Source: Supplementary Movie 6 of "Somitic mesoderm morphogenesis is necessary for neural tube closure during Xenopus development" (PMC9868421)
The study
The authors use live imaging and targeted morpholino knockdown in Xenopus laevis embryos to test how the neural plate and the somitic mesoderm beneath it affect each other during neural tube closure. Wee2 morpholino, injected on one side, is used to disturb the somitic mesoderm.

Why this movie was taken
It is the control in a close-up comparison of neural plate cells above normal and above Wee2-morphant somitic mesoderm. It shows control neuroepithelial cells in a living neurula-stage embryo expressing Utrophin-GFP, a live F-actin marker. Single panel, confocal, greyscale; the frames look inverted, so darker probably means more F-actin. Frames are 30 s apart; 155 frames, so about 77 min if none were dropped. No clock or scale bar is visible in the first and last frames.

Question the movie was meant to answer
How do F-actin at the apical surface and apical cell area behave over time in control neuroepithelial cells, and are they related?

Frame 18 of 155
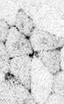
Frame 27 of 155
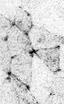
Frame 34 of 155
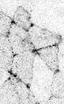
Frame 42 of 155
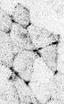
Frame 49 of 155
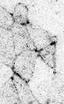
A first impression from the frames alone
Reporter-positive cells collapse into a thin chain while reporter-poor territory stays broad or grows. Seen: labelled apices fill much of the field in frames 1-60. By frames 114-155 the uppermost, central, outer and wedge cells form a narrow labelled strip flanked by wide blank areas. The signal-poor cell stays broad early on. Inference: the labelled cells could be a lineage with different behaviour, they could be constricting and passively stretching their neighbours, or Utrophin-GFP itself could alter contractility. Each explanation would change how the control is read. Blank territory may hold several cells, and unlabelled cells could also be constricting unseen.

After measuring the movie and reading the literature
Central labelled cells narrow; one unlabelled cell does not
In a frog embryo closing its neural tube, all four central cells that could be outlined and carry an actin label shrink into a thin strip while the one unlabelled cell that could be outlined roughly keeps its size, but labelled cells nearby stay broad, so this movie cannot tell an effect of the label from an effect of position or tissue.

What would decide this question cannot be tested here: no uniform membrane marker outlines the unlabelled cells, and only one pale cell can be measured. The cause is therefore open.

The collapse is real for the centre of the field. The labelled share of the upper two thirds stays at 0.66-0.70 to about frame 57, then falls to 0.26 by frame 155 over a stable background. Kymograph edges slide together rather than fade. All four central labelled cells that could be outlined shrink, by 54-91%. The one pale cell loses about 5% from frame 24 to 90 and 19% by frame 114; its readings at frames 1 and 8 are unreliable. It does not grow, and growth elsewhere in the blank zone cannot be measured.

The claim about all labelled cells is too wide. Labelled tissue at lower left stays broad throughout, and at lower right it spreads before receding.

Sister movies do not settle the role of the reporter. Movie 7, on the Wee2 side, is well labelled and does not collapse, but it is a different condition. On Movie 4's control side, four of four outlined cells shrink, two of them pale. Against my reading, the brighter ones shrink more: losses by frame 21 are 32%, 39% and 62% in order of starting signal, and a bright ring-like cell loses half its area within five frames. Watershed points the same way. Utrophin signal also rises with F-actin during constriction, so this cannot separate cause from consequence. The two pale cells may also be weakly labelled. Movie 2 shows that label is patchy with a membrane reporter too, but areas were not measured.

The most economical account is ordinary constriction near a hinge, seen through mosaic label, beside cells that do not constrict. I put this at about 80%, and a reporter or lineage effect at about 7-8%. The source paper already plots four control cells losing area as actin signal rises (Fig 6) and shows hinge formation and smaller control apices (Figs 4 and 5). Supplementary Figure 3 covers only Wee2-side cells. I found no labelled-versus-unlabelled comparison.

The nearest paper reports constricted cells interspersed with expanded ones at Xenopus hinges; another reports stretched ectoderm beside the narrowing plate. What remains is a confound in five cells of one movie, worth remembering when mosaic actin reporters serve as the control.

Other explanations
1. Tissue identity: labelled cells neural, blank cells surface ectoderm. For: the same group reports that ectoderm cells next to the plate increase in area and are stretched. Against: the pale cell at frames 8-48 lies between labelled cells. A variant of the best explanation, about 0.45.
2. Non-constricting plate cells among constricting ones. For: published constricted and expanded cells at hinges. Against: no elongation or growth of the pale cell was detected. Also a variant, about 0.35.
3. Utrophin-GFP itself, or the lineage carrying it, promotes constriction. For: 4 of 4 against 0 of 1 here; the brightness ranking in Movie 4 (n = 4); other actin probes alter cells (abstracts). Against: broad labelled tissue in the same frame, Movie 7 (different condition), and two pale Movie 4 cells that do shrink, although their cores lie slightly above blank and they may be weakly labelled. About 0.08. Not excluded.
4. Focus loss or folding hides unlabelled or lateral tissue. Against: stable background, smoothly converging edges; in Movie 3 the right side pales late and diffusely, unlike here. About 0.07 as the main cause. Bleaching or display scaling: about 0.02.
5. Unlabelled cells constrict unseen within the blank. Neither supported nor excluded; compatible with 1-4.

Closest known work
Nearest: PMC10733383 (opened by passages): Xenopus plate has constricted cells interspersed with expanded ones, especially at hinges; constricting cells can passively elongate neighbours; cells mosaic for GFP-Lmo7 mostly constrict. Same: shrinking beside non-shrinking cells. Differs: Lmo7 is an active manipulation; here the label is an actin reporter.
PMC9340557 (opened by passages): constriction drives the second phase of closure; ectoderm cells beside the plate grow in area, read as stretch. Differs: no reporter-level comparison in the passages read.
PMC9010020 (opened by passages): plate cells generally lose apical area as medial actin rises, with heterogeneity; LifeAct reporter.
Abstracts only: PMC7895924 (mosaic Vangl2, mouse); PMC5690639 and PMC6397297 (actin probes alter cells).
Left as new: only that label and shrinkage coincide in five central cells of one movie, which is an unresolved confound rather than a result.

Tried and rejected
Movie 4 watershed jumped for labW1, labW3, labW4 and early paleW2; thresholds merged larger cells. Hand outlines on enlarged frames replaced them for the control side and gave a smaller loss for paleC1 (-23% by frame 26) than watershed (-36%) or threshold (-52 to -62%) by frame 41. On the Wee2 side, by watershed, a pale cell goes 1256 to 998 px (-21%) and a labelled cell 749 to 596 (-20%), so they are not strictly constant but lose similar amounts; paleW2 goes 1858 to 2093 from frame 17 to 41. Movie 4 top blank area falls from 3386 to 718 px, partly by drifting out of frame, and left blank rises from 1726 to 2071; neither is a single verified cell. Movie 3 width of a low-signal cell was noisy and its blank reference changed with focus or position, so it is not counted. Movies 1 and 5 not opened.

